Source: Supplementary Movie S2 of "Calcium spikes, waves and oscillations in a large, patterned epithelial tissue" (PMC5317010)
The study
The authors use a genetically encoded sensor to film calcium in Drosophila epithelia, mainly wing imaginal discs dissected from third-instar larvae and kept in culture, and ask what kinds of calcium signals a large sheet of coupled cells can produce.

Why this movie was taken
To compare another fly epithelium with the wing disc. It shows the follicle epithelium enclosing a growing egg chamber, imaged ex situ under the same conditions as the discs (Schneider's medium with 5% fly extract and insulin, 23 °C). The cells express GCaMP5G through GAL4/UAS; the paper used actin or tubulin promoter drivers, and which one was used here is not stated. Single grey channel, brighter when cytoplasmic calcium rises. The general live-imaging method was a camera setup with 470 nm LED excitation and a 20x air objective. One panel; the printed clock (mm:ss) runs from 00:00 to 50:00. The distinct frames work out to about 10 s apart. No scale bar is seen in the first and last frames.

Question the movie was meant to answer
What does calcium in the follicle epithelium do over time in culture, and how does it compare with the wing disc?

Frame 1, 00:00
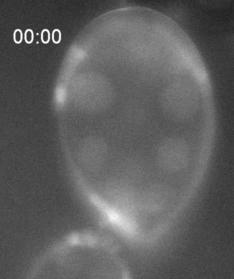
The egg chamber is a germline cyst, normally fifteen nurse cells and an oocyte, wrapped in a single layer of somatic follicle cells. Here the epithelium is cut in profile as the thin rim, and the larger, faintly paler round bodies inside are probably nurse-cell nuclei. They get smaller toward the pointed end and none is seen in the rounded cap. Because nurse cells beside the oocyte are usually the largest, the rounded end is probably posterior and holds the oocyte. The neighbouring chamber against the pointed end has a tighter curve, as a smaller, younger, more anterior chamber would, but one focal plane cannot settle the axis.

In fly epithelia generally, IP3 receptors release calcium from the ER, SERCA pumps it back, and innexin gap junctions let messengers pass between cells. GCaMP5G reports the cytoplasmic result. The experiment asks whether follicle cells in culture fire alone, in groups or as travelling waves, and whether they resemble the wing disc.

At the start, calcium appears uneven around the epithelium. The strongest patch spans a stretch of rim at the end facing the neighbour, two smaller foci sit on one flank, a broader, weaker rise occupies the opposite flank, and the rest of the rim is dim. The neighbour's epithelium also has bright spots, so activity is probably not unique to this chamber. High calcium in a few local groups is the likely reading, but a single frame cannot exclude patchy sensor expression or overlapping out-of-focus cells; cells that later dim would argue for signalling.

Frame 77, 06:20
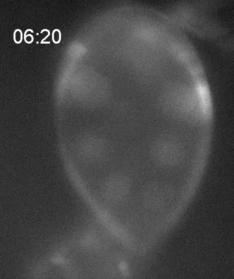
Follicle cells send calcium waves along the epithelium toward the pointed end about once a minute, so the uneven start was signalling rather than fixed sensor expression. Calcium along the flank on the neighbour's side reaches the stretch near the pointed end at 00:50, 01:50, 03:00 and 06:00, and is low there between arrivals. The fullest pair starts near the rounded end. On the opposite flank the active group moves from the shoulder at 05:10 past the middle by 05:30 and close to the tip by 06:00, about 70% of the chamber's length in 50 s. The neighbour-side flank follows the same course about 10 s behind, and both converge on the tip. By 06:20 a new group is already active below the opposite shoulder.

Contiguous 10 s steps make relay between cells much more likely than independent firing. In other egg chambers, such spread between follicle cells needs Inx2 gap junctions and is stopped by a phospholipase C inhibitor [PMC5256874], so IP3-driven ER release probably works here too, though nothing in this movie tests it. Each stretch stays high for only 10–20 s, so clearance, probably by SERCA, is fast. Egg chambers can rotate, but known rates of well under a cell width per minute are far too slow. Nurse-cell regions glow mainly beside active follicle cells, so this may be out-of-focus light rather than germline calcium.

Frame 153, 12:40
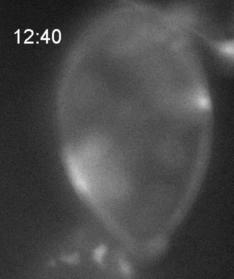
The follicle epithelium keeps launching waves toward the pointed end, with the middle of each flank typically refiring after about 60–80 s. On the flank opposite the neighbour, the peak moves from the middle at 07:20 to the tip by 07:50, about a third of the chamber's length in 30 s. On the neighbour-side flank, one wave runs from above the middle at 08:20 to near the tip at 08:50, about half the length in 30 s, and another travels from the shoulder at 09:10 to below the middle by 09:40. At 08:10 and 09:10 a soft band joins the two flanks across the interior, as expected if a front wraps around the sheet and is seen through its out-of-focus faces.

Two large waves descend both flanks from 10:50 and merge at the tip by 11:10. Others are smaller or die before the tip: the strong group at 09:40 leaves one focus lower down at 09:50. The same cells can thus join a long wave in one cycle and little in another, perhaps because recovery is uneven. By 11:40 activity is again mainly near the rounded end; a strong wave then descends the neighbour-side flank from 12:20 and a new group appears on the opposite flank at 12:40.

A strand outside the chamber flares at 08:20–08:50 and again at 12:20–12:40. It is probably ovarian muscle sheath, firing on its own slower rhythm.

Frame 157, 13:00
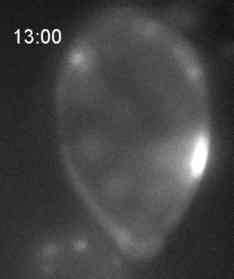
A calcium wave runs along one flank of the follicle epithelium, toward the end facing the neighbouring chamber. The peak starts as a small group at 12:40, occupies the adjoining stretch at 12:50 and reaches a longer, brighter group at 13:00, while cells behind it largely return to low calcium. Contiguous steps at 10 s spacing make relay between cells more likely than independent firing. The growing response suggests regenerative release, probably messenger passing through gap junctions and triggering ER calcium release in each cell, with SERCA clearing the rear.

The wave covers about a fifth of the chamber's length in 20 s, somewhat slower than the fastest earlier waves, so speed differs between waves or along the chamber.

The opposite flank's group is the lower part of the wave that began at its shoulder at 12:20. It drops sharply by 12:50, while a new focus appears nearer its far end, so the flanks are out of step. The outer strand also dims and the neighbour shifts, consistent with muscle-sheath movement; tissue leaving focus could therefore contribute to that drop.

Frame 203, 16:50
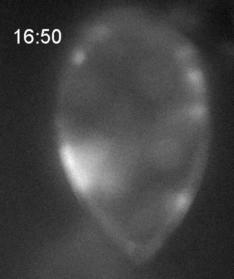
The follicle epithelium completes the wave of 13:00 and repeats it. The active group moves into the lower flank at 13:10 and fades close to the tip at 13:20. Mid-flank cells on that side fire again in a very long arc at 14:30–14:40, then a third time around 16:10, about 90–100 s apart, so this stretch recovers within that time, probably as IP3 receptors reset and ER stores refill.

The 14:40 bout is the largest of the interval. Both flanks carry waves that lie in the lower third at 14:50 and reach the tip by 15:00. The 16:00 wave is weaker: it advances only from the middle to just below it by 16:20 and leaves small foci farther down at 16:40–16:50, so response growth is not a general rule. Meanwhile the neighbour-side flank fires at its shoulder at 16:30 and delivers a broad, strong group to mid-flank by 16:50, about a third of the chamber's length in 20 s. Between 13:40 and 14:20 only short groups near the shoulders fire on either side, so some starts fail to spread along the visible rim.

Small groups near the far end reactivate repeatedly and may be trigger sites. Nurse-cell nuclei stay faintly visible while the nearby rim is quiet, supporting out-of-focus follicle light as the source of the 16:50 interior glow. The outer strand, probably muscle sheath, flashes independently at 16:00–16:30.

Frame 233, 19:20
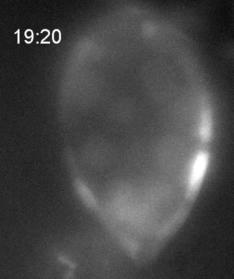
The follicle epithelium sends further calcium waves toward the neighbouring chamber, with a near-quiet pause at 17:20. On the flank that was strongest at 16:50, that wave reaches the tip by 17:10. The next starts near the far end at 17:30, crosses the middle by 18:00 and lies lower at 18:10. A third starts at the shoulder at 18:40, fires the middle at 19:00 and lies farther along by 19:20. Successive waves thus leave the same shoulder about 70 s apart, and the middle follows at nearly the same interval, as expected if each start is relayed, probably through gap junctions.

The other flank is out of step. It shows only small foci at 18:10, then a moderate arc close to the tip at 18:30, while a focus near its far end is also active. By 19:20 a long arc fires there at mid-flank in two adjacent parts, the brightest response of this interval.

At 17:40–18:00 a soft band crosses the interior between the flanks and moves toward the pointed end, so part of the same front probably runs over the out-of-focus face. The interior glow near the pointed end at 19:20 probably has the same origin, since nurse-cell nuclei hold steady during lulls.

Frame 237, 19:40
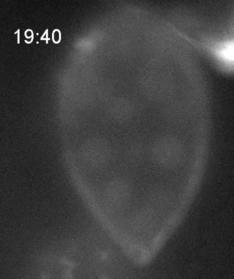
The calcium waves on both flanks of the follicle epithelium reach the pointed end, beside the neighbouring chamber, and die out there. By 19:30 the brilliant mid-flank group has nearly cleared, leaving a weak remnant, while calcium is raised along that flank toward the tip; the opposite flank's small group has become a longer, brighter arc running to the same place. By 19:40 both have fallen to a dim, even rim. That rim stays sharply in focus, so the final drop is probably real calcium clearance, perhaps by SERCA, within about 10 s. Neither wave visibly passes the tip, as expected if the cells beyond have just fired and are refractory, though this is a guess.

One small far-end group brightens as the rest quiets, again fitting a trigger region there.

An intensely bright body with a thin strand appears outside the chamber at 19:30, probably contracting muscle sheath. The chamber shifts at the same time, so movement may have contributed to the 19:20–19:30 changes.

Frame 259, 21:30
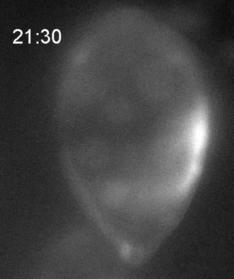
The follicle epithelium sends two more rounds of calcium waves toward the pointed end, partly along its visible flanks and partly over its out-of-focus face. At 20:00 cells near the far end fire on both flanks. By 20:10 a soft band links them across the interior, by 20:20 activity lies at mid-flank, as a long group on one side but a single small focus on the other, and by 20:30 the long group is lower. The rim is nearly quiet at 20:40.

The first flank then fires strongly at its shoulder at 21:00 and is weak at 21:10, but a group appears farther down the same side at 21:20, about where a wave at the usual speed would be. The faint step at 21:10 was therefore probably a front running slightly out of focus rather than a failed wave.

The other flank has a compact shoulder group at 21:10, an arc below the middle at 21:20 and a longer, brighter arc at 21:30 whose peak lies nearer the far end than the one before. That is too irregular for one advancing front. Two groups, or two fronts arriving by different routes across the face, are more likely. The interior glow at 21:20 and the band beside the 21:30 arc support spread over that face. Both shoulders start activity, so the trigger region is probably broad.

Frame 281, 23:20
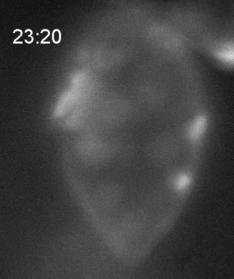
The follicle epithelium finishes its large wave, launches a smaller one, then fires strongly again. By 21:40 the brilliant arc has shrunk to two small groups either side of the pointed end, as if fronts from both flanks arrive there, and by 21:50 the rim is nearly quiet.

The next wave follows the opposite flank: faint at the shoulder at 21:50, a compact focus at 22:00, a broader group at 22:10, mid-flank at 22:20 and a strong small focus below it at 22:30, covering about a third of the chamber's length from 22:00 to 22:30. A focus at the tip at 22:30 lies ahead of it. Soft patches over the interior at 22:20 and 22:40, while the nearby rim is dim, are probably parts of the front on the out-of-focus face.

After a quiet rim at 23:00, a short bright group fires at 23:10 within the stretch that held the 21:30 arc. At 23:20 one focus lies just beyond it, probably its leading remnant, and another lies behind it with dim cells between, probably a second front following. A long group now fires at the shoulder of the other flank. Cells that recently fired in one long arc can thus be recruited a few at a time, perhaps because their recovery is uneven. Probable muscle sheath flares outside and the chamber shifts, so focus may also contribute.

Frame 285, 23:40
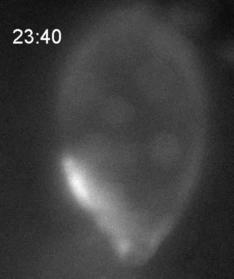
A calcium wave passes along the flank that held the long group at 23:20, again toward the pointed end, while the opposite flank quietens. The peak lies at the shoulder at 23:20, in a somewhat weaker adjoining group at 23:30 and in a brilliant lower arc at 23:40, with the cells behind back to baseline. That is about a third of the chamber's length in 20 s, within the range of earlier strong waves. The stronger response farther on suggests regenerative release, probably relayed through gap junctions into well-recovered cells, although the weaker middle step may mean that part of the wave ran outside focus.

On the opposite flank, the lower focus is farther toward the tip by 23:30 and only a weak group near the tip is left by 23:40. A new group fires at its shoulder at 23:30 with a soft band reaching obliquely over the interior, and has cleared from the rim by 23:40; that front may continue on the out-of-focus face. The small focus at the tip may be the arriving lower wave or the other flank's leading cells, so the two waves may meet there. Probable muscle sheath dims too, so slight movement may contribute.

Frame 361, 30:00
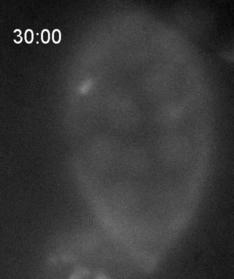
The follicle epithelium keeps producing large calcium waves, now seen increasingly on its face rather than in profile. A strong shoulder arc fires at 24:20. A wave then crosses the opposite flank from 24:50, lies below its middle at 25:00 and reaches the tip region by 25:10. The flank that carried the 23:40 arc fires again as a long arc at 25:50, moving from below the shoulder at 25:40 to the lower flank at 26:00, so those cells have recovered.

Two bouts show the shape of the front. At 27:00 a broad band crosses the interior from a bright arc on one flank to the other side, then breaks into groups near the pointed end by 27:10. At 28:10 a strong group fires at mid-flank; at 28:20 a continuous curved front spans the whole width of the chamber, and by 28:30–28:40 activity is near the tip. Flank events treated as separate can therefore be edges of one front wrapping the sheet. Between bouts the epithelium is almost silent, at 27:40–28:00 and 29:50. Smaller foci fire at 29:10–29:30, and a compact shoulder group at 30:00.

The rim has softened and different nurse-cell nuclei are now visible, so the focal plane has moved relative to the chamber and dimmer rim responses cannot be read as weaker signalling. Probable muscle sheath flashes separately at 28:40–29:10.

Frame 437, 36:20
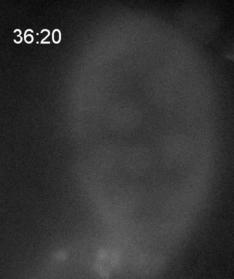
The follicle epithelium still fires in waves, separated by short silences, though few now match the earlier ones. At 30:10 cells near the far end fire; at 30:20 a group is active at mid-flank, at 30:30 a band reaches inward below it, and by 30:40 activity lies closer to the pointed end. At 30:50–31:00 the opposite flank fires a long arc, then strong groups on both flanks with a soft band between them.

The largest bout begins at 32:20: a front runs obliquely across the whole chamber while strong groups fire on both flanks, and the signal passes to the pointed end between 32:30 and 33:00. Recruitment of many cells is therefore still possible after more than half an hour in culture. At 33:10 a thin line of active cells crosses obliquely near the far end while a separate group fires at mid-flank, and at 33:20 an arc lies lower on that flank, so the mid-flank group probably travelled on. Later bouts at 33:50, 34:40–35:00 and 35:40–36:00 involve smaller groups.

The oblique lines probably are fronts on one face of the epithelium. Ovariole muscle also runs circularly [PMC1526757], so a muscle fibre is possible, but several lines join follicle-cell groups at the rim. The chamber is almost silent at 36:20. The rim is blurred, so weaker later bouts may partly reflect lost focus; declining excitability remains unproven.

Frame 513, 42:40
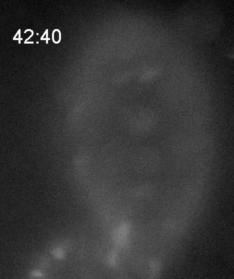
The follicle epithelium continues to fire in bouts about a minute apart, but each recruits fewer cells than before. In one, lines and small foci appear over the interior at 36:50–37:00, a strong focus and a second group lie lower at 37:10, and the activity ends in the lower third and then at the tip by 37:30. Others follow at 38:00–38:10, 39:00–39:20, 40:00–40:20 and 41:00–41:30. At 39:10 a thin line of active cells crosses the chamber obliquely with several groups firing on both sides of it, and at 41:20 a band spans about two thirds of the width. Relay between neighbours therefore persists, because independent cells would not form such continuous bands, although the progress of each bout is harder to follow than earlier.

Between bouts the chamber is nearly silent, for example at 38:50 and 40:40, and most foci clear within 10 s.

The active area has fallen several-fold since about 25 minutes, while the rim was already blurred by then and lost little more sharpness. Part of the decline is therefore probably real, perhaps because IP3 production or ER stores are running down, though a further shift of the focal plane across the curved epithelium could hide much of each wave. The neighbouring chamber keeps flashing, which argues against general failure of the culture.

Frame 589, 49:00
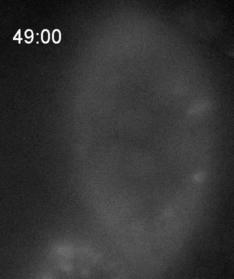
The follicle epithelium still fires in repeated bouts, most of them small groups and short bands. They occur at 42:50, 43:20, 44:20–45:00, 45:20, 46:00, 46:40–46:50, 47:40 and 48:30, roughly one a minute. The strongest starts at 44:20, when groups fire over the interior and a band crosses the lower part of the chamber. At 44:30 a bright arc fires at mid-flank on the neighbour's side, and at 44:40 its activity lies lower along that flank, nearer the pointed end. This is again travel toward the tip, and it shows that cells can still be recruited in sequence. At 44:50 new groups and a long oblique band follow.

Most bouts leave no clear trail between successive views. Brief transients, a blurred rim and fronts crossing the curved face could all hide it, so I cannot tell whether direction has become random or is simply unresolved. The quiet moments at 47:00 and 48:50 fall between bouts and do not mean that activity has stopped. At 49:00 two small, separate foci fire on one flank with dim cells between them.

Local triggers thus persist at nearly the earlier rhythm while recruitment is usually small, perhaps from weaker IP3 production or store refilling. The thin oblique line at 48:00 coincides with a flare of the outer strand, so muscle sheath is possible there. The neighbouring chamber remains active.

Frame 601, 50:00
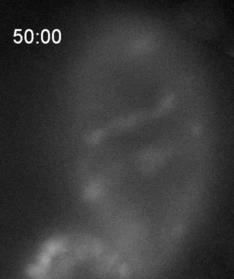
The follicle epithelium ends the recording still firing often, in small groups and short bands whose foci mostly clear or move within 10 s. The two foci of 49:00 are largely gone by 49:10, when an oblique band lights up across the chamber; at 49:20 the strongest group lies lower, nearer the pointed end. On one flank, a compact focus near the shoulder at 49:20 is followed by one at mid-flank at 49:30. From 49:40 to 50:00 foci on the other side lie progressively closer to the pointed end, consistent with short relay between a few cells.

A similar oblique line appears at 50:00, slightly nearer the far end. The outer strand flares at 49:30 without either line, weakening the link to muscle sheath, though a separate fibre remains possible besides a follicle-cell front. Long, bright waves are no longer seen, but in this blurred view that could be loss of recruitment, loss of focus or both.

Follicle cells thus show recurrent, brief, often directional calcium signalling without whole-sheet synchrony. In wing discs cultured in similar medium, single waves recurred about every 14 minutes and kept each cell's calcium high for about 6 minutes [PMC4980486], so this epithelium runs on a much faster clock.

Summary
Follicle cells form a single coupled sheet around the germline cyst, and GCaMP5G shows brief calcium waves sweeping along it through most of the recording. In the first 24 minutes, waves start mainly near the rounded end and run down both flanks to the pointed end beside the neighbouring chamber. They cover roughly a fifth to a third of the chamber's length in 20 s, some faster, and the 05:10–06:10 pair travels about 70% of it in 50 s. A given mid-flank stretch refires about every 70 s (mostly 40–140 s) and stays high for only 10–20 s. The two flanks sometimes fire together (05:40, 11:00, 14:50) and often out of step. Soft bands over the interior, and a continuous front across the chamber at 28:20, show that flank events can be edges of one front on the curved sheet. Large bouts continue to 32:20–33:00. After about 36:00 bouts still come roughly once a minute but recruit small groups and short bands. The focal plane shifts, mainly after 18:00, and blurs the rim, so part of this decline is optical. In other egg chambers, spread between follicle cells needs Inx2 and phospholipase C [PMC5256874]; neither was tested here.

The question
Follicle calcium in culture is recurrent, transient and usually travels toward the pointed end, as the 10 s sequences ending at 06:00, 08:50, 11:10, 13:00 and 23:40 show; it is never synchronous across the visible epithelium. Like the wing disc, it forms repeated waves that are probably passed between coupled cells. The timing differs. Cultured discs in a published study had waves about every 14 minutes, with each cell high for about 6 minutes, and these required the IP3 receptor, SERCA and Inx2 [PMC4980486]. In this paper's disc movie S1, pouch regions stay high for about 100 s and refire after about 340 s. Follicle cells are therefore several times faster in both respects. Relay through gap junctions is inferred here. One focal plane, fading focus and 10 s sampling limit wave extent and leave late direction unresolved.

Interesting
First, most resolved waves travel toward the pointed end. Nurse-cell nuclei grow larger toward the rounded end and the neighbour at the pointed end looks smaller, so this is probably posterior to anterior. A trigger region or graded excitability near the oocyte could explain it. I am confident of the bias before 24:00 and moderately sure of the axis. Volumetric imaging of several chambers with a polar-cell marker such as Fas3 would test both.

Second, the same stretch joins a long wave in one cycle and little in another (strong at 14:40, smaller at 16:10). Uneven recovery of IP3 receptors or ER stores could gate spread, but fronts also run out of focus, as at 21:00–21:20. Volumetric imaging, then local IP3 uncaging at different intervals with and without innexin knockdown, would separate these.

Third, bouts keep their rhythm of about one a minute while their active area falls several-fold between about 25:00 and 38:00. The rim was already blurred at 25:00 and lost little more sharpness, which hints that recruitment really fell while triggering did not. My confidence is low because focus can move across a curved sheet unnoticed. Refocused imaging with a calcium-independent reference, then fresh medium or insulin, would help decide.

